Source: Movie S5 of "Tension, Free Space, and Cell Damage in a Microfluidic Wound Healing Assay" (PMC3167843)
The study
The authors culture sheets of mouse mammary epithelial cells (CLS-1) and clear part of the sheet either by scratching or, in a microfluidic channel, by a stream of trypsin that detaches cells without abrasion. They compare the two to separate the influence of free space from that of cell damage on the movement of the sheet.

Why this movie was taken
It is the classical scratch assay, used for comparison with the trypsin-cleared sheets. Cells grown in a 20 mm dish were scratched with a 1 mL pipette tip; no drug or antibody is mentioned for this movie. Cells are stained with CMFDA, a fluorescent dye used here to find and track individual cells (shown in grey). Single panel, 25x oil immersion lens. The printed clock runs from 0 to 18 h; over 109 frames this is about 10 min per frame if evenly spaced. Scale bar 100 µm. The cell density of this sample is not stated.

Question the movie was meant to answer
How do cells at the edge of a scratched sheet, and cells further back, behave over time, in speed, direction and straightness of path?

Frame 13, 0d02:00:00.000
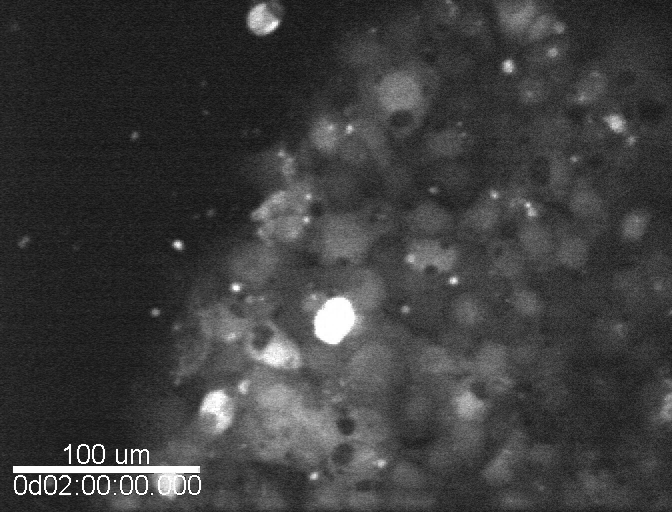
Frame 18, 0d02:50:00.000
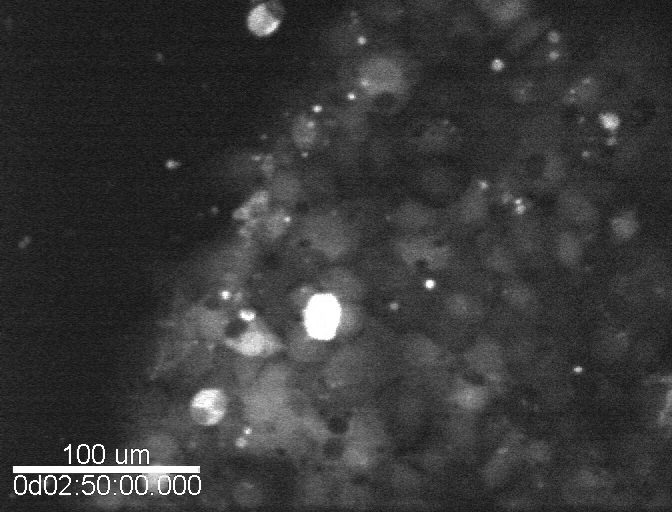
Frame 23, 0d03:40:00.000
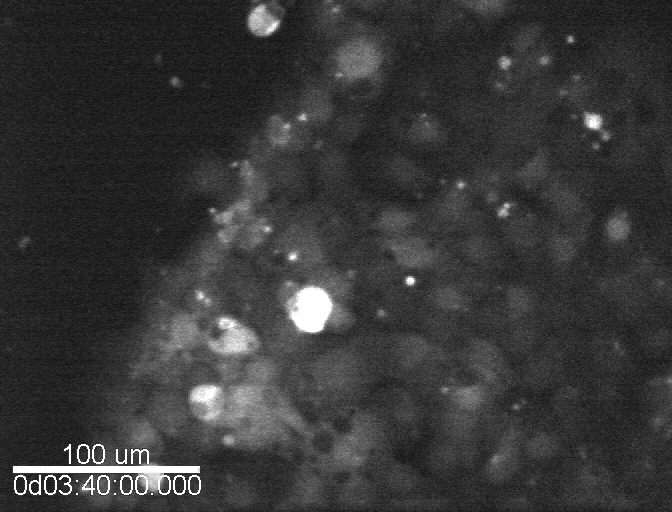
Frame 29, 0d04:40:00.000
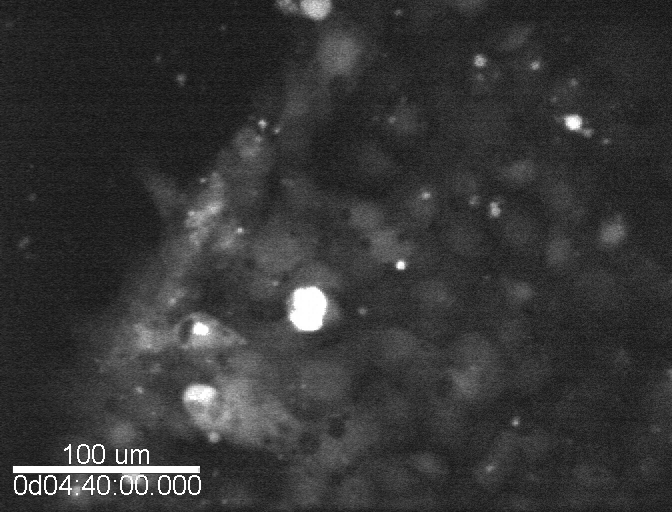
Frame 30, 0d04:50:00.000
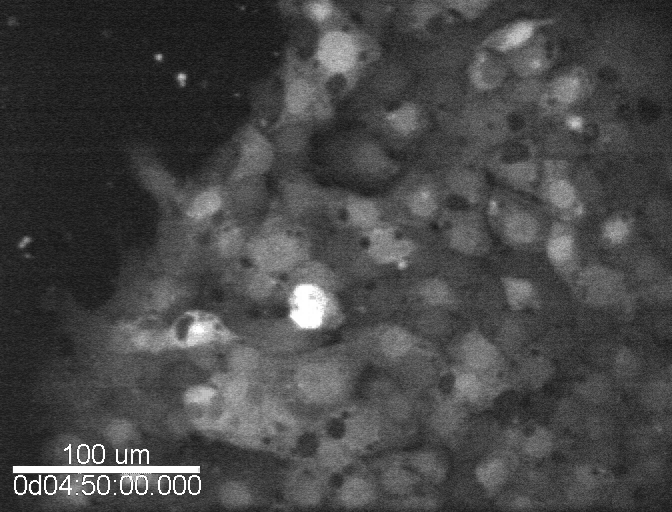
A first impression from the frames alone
Two cells in the notes are probably one nearly stationary cell that repeatedly shows a bright crescent around a dimmer sphere, like a cell-in-cell structure. Seen: the rounded cell near the lower margin (about 2:00-4:40) and the 'bright rounded cell' of later notes (about 8:40-18:00) lie at almost the same place. A stained patch stays there between them, and the net shift from 4:40 to 18:00 is only roughly 15 µm while neighbours pass by. In both periods the cell shows a bright cap or crescent around a dimmer, smooth, round part. It flattens between these periods, never yields daughters and is still there at 18 h. Known: crescents pushed aside by a round inclusion are typical of entosis, efferocytosis or a large vacuole, and entosis is favoured by weakened matrix attachment. Inference: this may be a long-lived cell-in-cell pair or an inclusion-bearing cell that has lost traction, which would explain both the rounding and the failure to follow. The notes considered mitosis and damage but did not link the two periods. The refocus at 4:50 limits certainty.

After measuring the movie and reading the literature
Round cell with an inclusion trails the sheet
In a scratched sheet of mouse breast cells, one rounded cell keeps a bright crescent around a dimmer ball for about 17 hours and is left behind by all 11 tracked features near it, but the movie cannot show whether the ball is another cell or a large vacuole.

What the dim ball is cannot be tested here: there is no membrane, nuclear or lysosome label and no z-stack. What follows concerns one cell.

The first reader proposed that two sightings of a rounded cell, early and late in a scratch-wound movie, are one cell that barely moves and carries a dim ball under a bright crescent. The linking is supported. Tracking gives one unbroken path from frame 1 to 109, a continuous streak in kymographs. Across the refocus between frames 29 and 30, cap and ball both reappear within 3-4 pixels, and the ball is still found through the middle period. Frames 60-64 are weakest but look continuous.

'Nearly stationary' needs narrowing. The cell advanced about 25 µm in its first five hours. From 4:50 to 18:00 it moved a net 15.1 µm; 0 of 11 tracked features within 100 µm, and 2 of 56 overall, moved as little (median 54.5 µm). Most of the lag falls between 4:50 and 11:30 (1.7 µm, 0 of 91 as slow). Afterwards it is weak: 8 of 86 features were as slow.

The crescent is a real structure: a closed rim around a disc of about 10 µm at frames 55-59, with the dim side moving from below to the right, which fixed shading would not do. A second compartment, suggested by eye at frame 18, is not confirmed by a line profile.

The identity stays open. Relative to its crescent the ball is brighter (0.46-0.51) than a vacuole in an edge cell (0.22-0.27) or the dim sector of an isolated rounded cell (0.25-0.28). That favours dyed contents, but underlying sheet could supply the difference. The isolated cell shows that a host is not needed for the bright-and-dim look. In 1 of 4 other movies, S6, one cell keeps a crescent around two inclusions for 34 hours, without a scratch and under E-cadherin antibody; this speaks against a scratch-specific event and weakens classical entosis. I favour a vacuolated or compartmented rounded cell (about 50%) over a cell inside a cell (about 30%). That the inclusion causes rounding or lag is untested; a cell resting on the sheet would also be left behind.

The source paper's scratch figures (5 and 6) give area, vectors, speed and straightness, and the passages read do not mention such a cell. Cell-in-cell formation in attached epithelium is known (PMC5505699). What remains is a well-measured single case with ordinary explanations.

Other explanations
1. Cell inside a cell, entosis-like or engulfed neighbour (about 30%). For: closed rim, crescent, ball of nucleus or small-cell size, grey rather than black, lasting 17 h. Against: no nucleus or membrane seen, no entry event seen, no visible degradation; the S6 twin exists under E-cadherin antibody although classical entosis uses E-cadherin junctions (it could have formed earlier or the block be partial).
2. Ordinary nucleus or focus dome (about 15%). For: about 10 µm is nuclear size; a second compartment is not firmly shown. Against: nuclear regions of flat cells here look brighter than cytoplasm; the ball survives a refocus and changes side.
3. Different cells swapped at the refocus or at frames 60-64 (about 5%). Against: positions match within 3-4 px across the refocus; kymograph unbroken.
4. A rounded cell resting on the sheet, which slides beneath: explains the lag whatever the ball is; not separable without z.
Mitosis is unlikely: no daughters seen in 18 h.

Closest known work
Nearest opened: PMC5505699 (passages): mitosis-driven entosis in attached epithelial cells, including MCF7 breast cells. Same: a cell-in-cell structure in attached epithelium after rounding. Differs: Cdc42 loss or taxol, stained nuclei and junctions, no wound; here no division and no proof of an inner cell. PMC7563411 (passages): review; entosis needs an inner cell, crescent nucleus and entotic vacuole; 80% of BxPC3 pairs persist without degeneration. Same: crescent round a body, long life. Differs: no nuclei or membranes seen here. Abstracts only: PMC3022573 (mammary epithelium clears dying cells), PMC10907354 (entosis fates). One search on scratch wounds and cell-in-cell returned no such report; that is a thin search. Left as new: only a single description of a lagging, inclusion-bearing cell in a wound sheet.

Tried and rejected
Patch-correlation flow disagreed with visible landmarks and is not used; replaced by landmarks and forward-backward checked features. The nucleus track jumped onto the object by frame 85; only frames 53-70 are usable (17 µm against about 4 µm). Some vacuole picks in a check (frames 8, 10, 30, 33, 36) fell on other dark spots and are discarded. Results against the reading: early movement of 25 µm; weak lag after frame 70 (8 of 86 as slow); no separate dip for a second compartment; brightness difference explainable by sheet overlap; the S6 twin without a scratch. A check returned nothing and was rerun.

